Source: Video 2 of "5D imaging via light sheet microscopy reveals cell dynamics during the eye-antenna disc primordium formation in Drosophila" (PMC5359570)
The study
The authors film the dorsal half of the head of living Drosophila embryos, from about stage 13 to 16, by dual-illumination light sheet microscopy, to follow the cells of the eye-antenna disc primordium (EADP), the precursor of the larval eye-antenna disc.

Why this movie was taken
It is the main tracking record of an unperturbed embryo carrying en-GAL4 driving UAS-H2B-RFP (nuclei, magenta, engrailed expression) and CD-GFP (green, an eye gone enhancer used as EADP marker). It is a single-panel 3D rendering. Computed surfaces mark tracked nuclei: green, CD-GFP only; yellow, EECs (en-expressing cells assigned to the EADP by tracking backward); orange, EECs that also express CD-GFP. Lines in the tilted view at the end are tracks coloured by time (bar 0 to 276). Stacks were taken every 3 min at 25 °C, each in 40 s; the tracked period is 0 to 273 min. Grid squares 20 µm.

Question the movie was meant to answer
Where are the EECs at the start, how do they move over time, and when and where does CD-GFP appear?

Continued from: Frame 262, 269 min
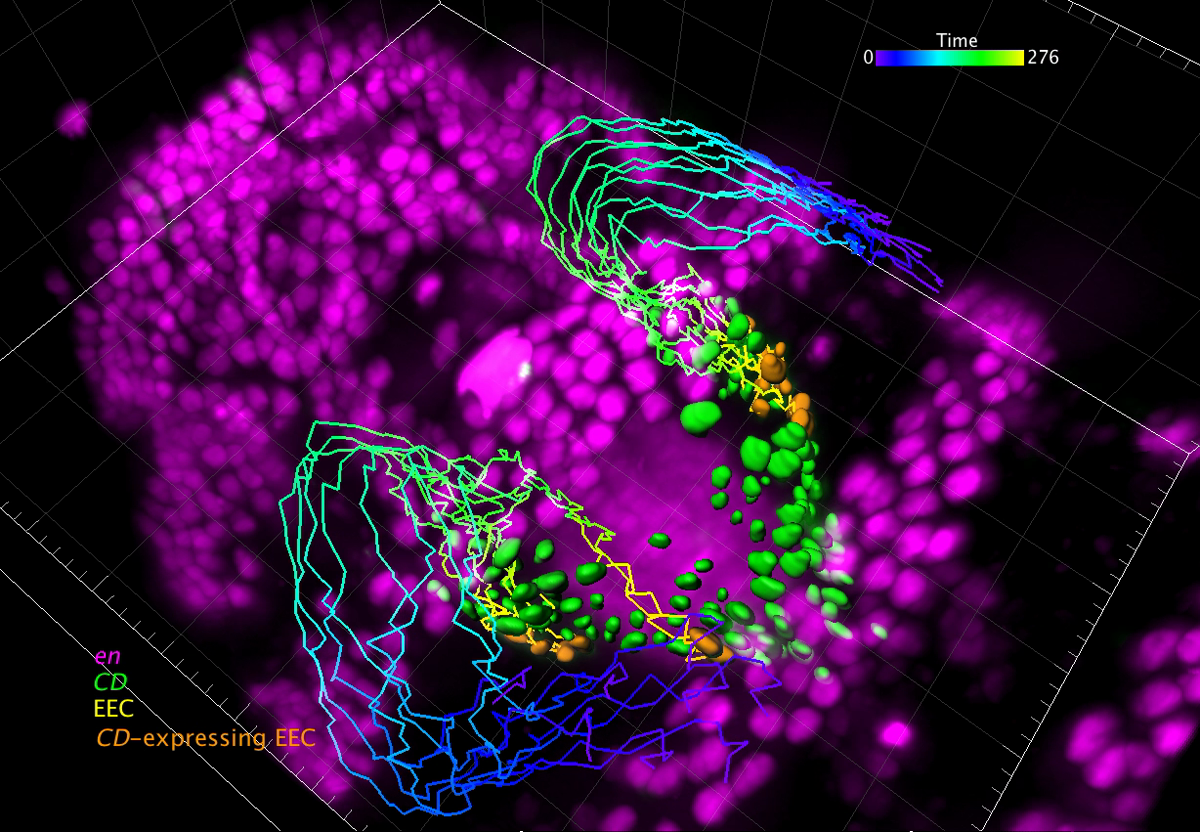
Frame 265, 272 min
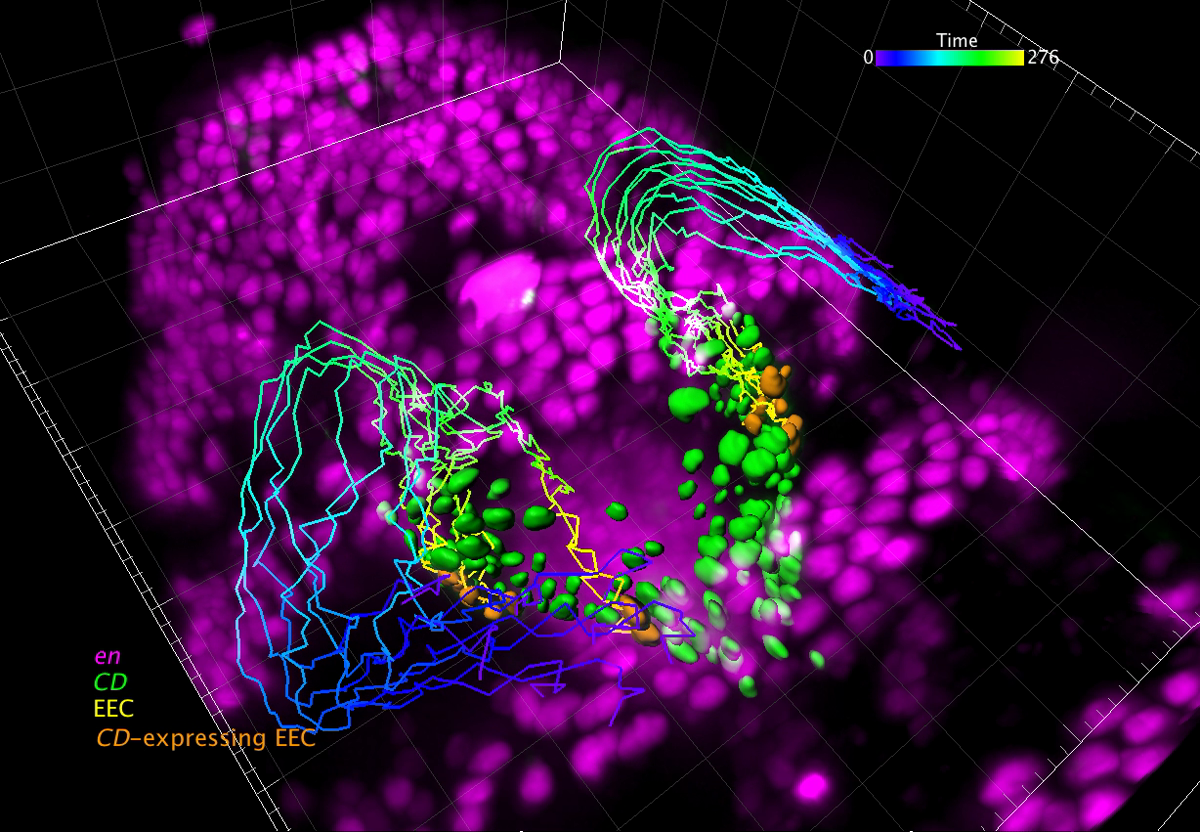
The embryo remains at 276 min, so no cell moves, divides or changes reporter state, but the turning view strengthens the evidence that the EECs ended at a different depth from where they began. In one group, the earliest track segments keep shifting relative to the stationary EECs and now cross both the front cluster and the rear subset. That parallax is expected if cells began in the surface ectoderm and were carried beneath it by head involution.

In the opposite group, the early paths now converge into a narrow bundle, while the turn stays fanned and nested. These cells therefore probably travelled side by side in a thin, curved sheet, here seen closer to edge-on, although the tracks cannot separate passive carriage from active migration.

The arms still form a continuous-looking U, with most EECs along its outer side. At the rear, CD-only cells look more loosely spaced from this angle, so the apparent join may be a sparse bridge rather than tight contact.

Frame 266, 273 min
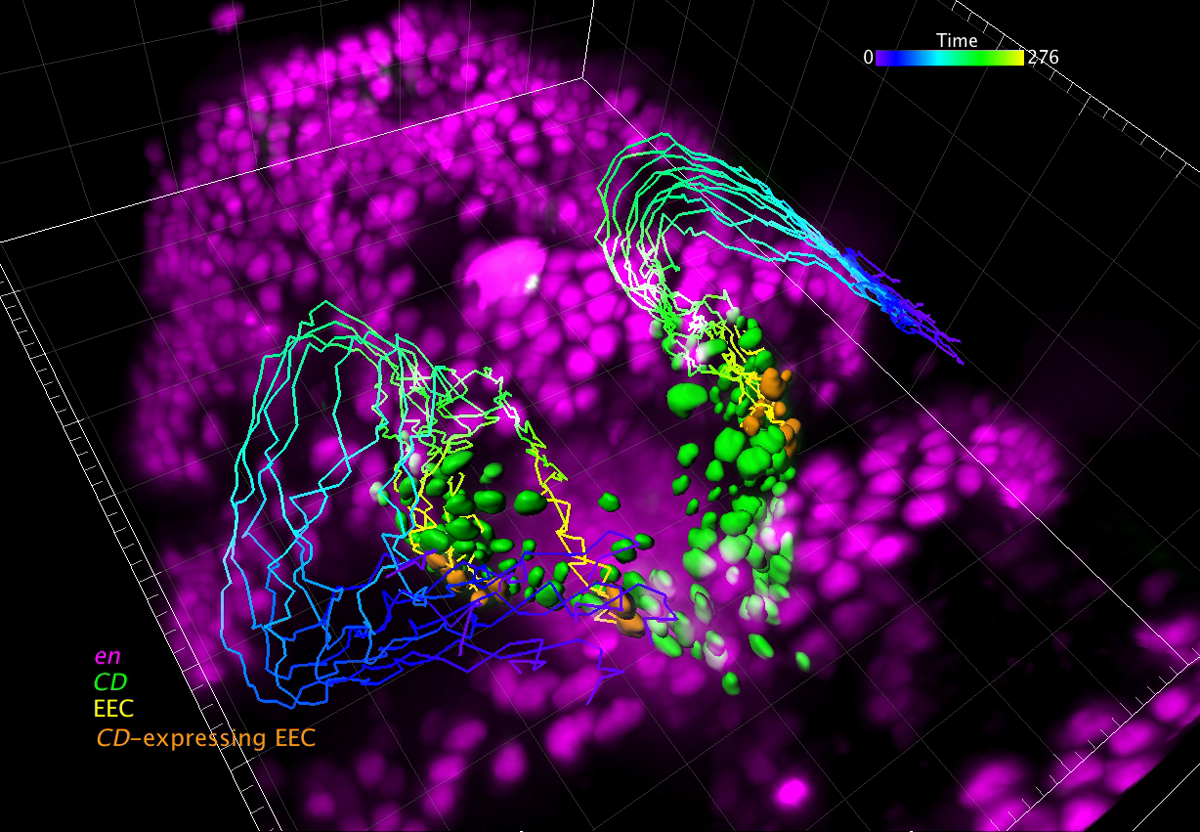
The EECs and CD-only cells do not move or change reporter state: the embryo is still held at 276 min, and only the viewing angle turns slightly further. Nuclei keep their neighbours, every EEC remains CD-positive, and the arms still form a sparse, continuous-looking U.

In one group, the earliest track segments shift a little more than the stationary EECs they cross, so the depth difference between start and end points persists. One correction: I tied that parallax too closely to invagination. The tracks are drawn in the imaging volume, so the embryo roll suspected early on would also change depth, and the two sides' early paths look very different, one a broad loop and the other a narrow bundle. Invagination remains the better-supported cause of the EECs' internal position, because the dorsal ridge and trunk stripes were seen passing over them, but the parallax probably combines both effects.

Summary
The eye-antenna primordium is assembled from dispersed ectodermal cells on both flanks of the dorsal head and carried inside by head involution. On the movie clock, about 18 EECs start in two loose groups at 0 min and move anteriorly from about 6–12 min, partly with shared tissue or embryo drift; part is probably real, because EECs also pull ahead of the dorsal ridge in a side view of another embryo. From 78 min they begin to switch on the *eye gone* enhancer, and CD-only cells join them by 126 min. Between 108 and 180 min both groups turn toward the midline while the engrailed-positive dorsal ridge, then T1, slides over them; the authors mark all EECs as invaginated at 162 min. At about that time the primordium stops advancing and begins to move backward beneath the advancing trunk epithelium, probably with the extending dorsal pouch. Every EEC is CD-positive by 234 min. By 276 min the two arms form a sparse, nearly continuous U. The coherent tracks suggest carriage in a tissue sheet, but active migration is not excluded.

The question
The movie answers this clearly for EEC positions and paths, and partly for CD onset. EECs start laterally on both flanks (25 and 89 min labels), move forward, turn inward, go under the dorsal ridge and then move backward (124 to 253 min labels; tracks at 265 and 273). The backward leg starts between about 150 and 168 min on the clock (195 min label). In the study's separate track views from 126 min, cells dive and return at a deeper level. CD appears first in an EEC at the posterior, midline-facing edge of one group at clock 78 min. It spreads patchily to all EECs by 234 min, while CD-only cells appear among and behind them, and later on their midline-facing side. Raw CD-GFP is hardly visible until about the last tracked time, so onset rests on the authors' marking and lags enhancer activation. Backward tracking also omits early engrailed cells that left the primordium or died.

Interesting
1. EECs end mostly along the outer edge of the U, with a separate rear subset on one side (265, 273). Mixing is incomplete but not absent, since another track record from the study follows CD-only cells through the EEC cluster. Whether EECs come from one head segment or several stays open: fusion of several is the usual view, but fate mapping argues for the antennal segment alone (PMC9836018). Moderately sure of the pattern, unsure of the cause. Photoconverting small EEC groups and following their descendants would test it.

2. The primordium reverses as invagination finishes, while the epithelium above advances, and T1–T2 stretches, then compresses. A diffuse, deep RFP mass at the midline already moves backward from about 80 min, at a speed similar to that of the EECs later, so the EECs may join a general retraction of deep head tissue. Opposite movement is fairly certain because the large RFP body stays put; the pouch pulling the primordium backward is a guess. Laser-cutting the pouch or blocking ridge movement, with a membrane marker, would test it.

3. CD-only cells bridge the midline, and conversion of EECs continues long after invagination. The arms also meet in a second embryo from the study. The two halves may be physically joined, and CD activation may depend on something other than folding. Contact is uncertain because the bridge is sparse; the timing is moderately sure. Membrane imaging would test contact, and MS2 reporting of the enhancer in normal and involution-defective embryos would test timing.

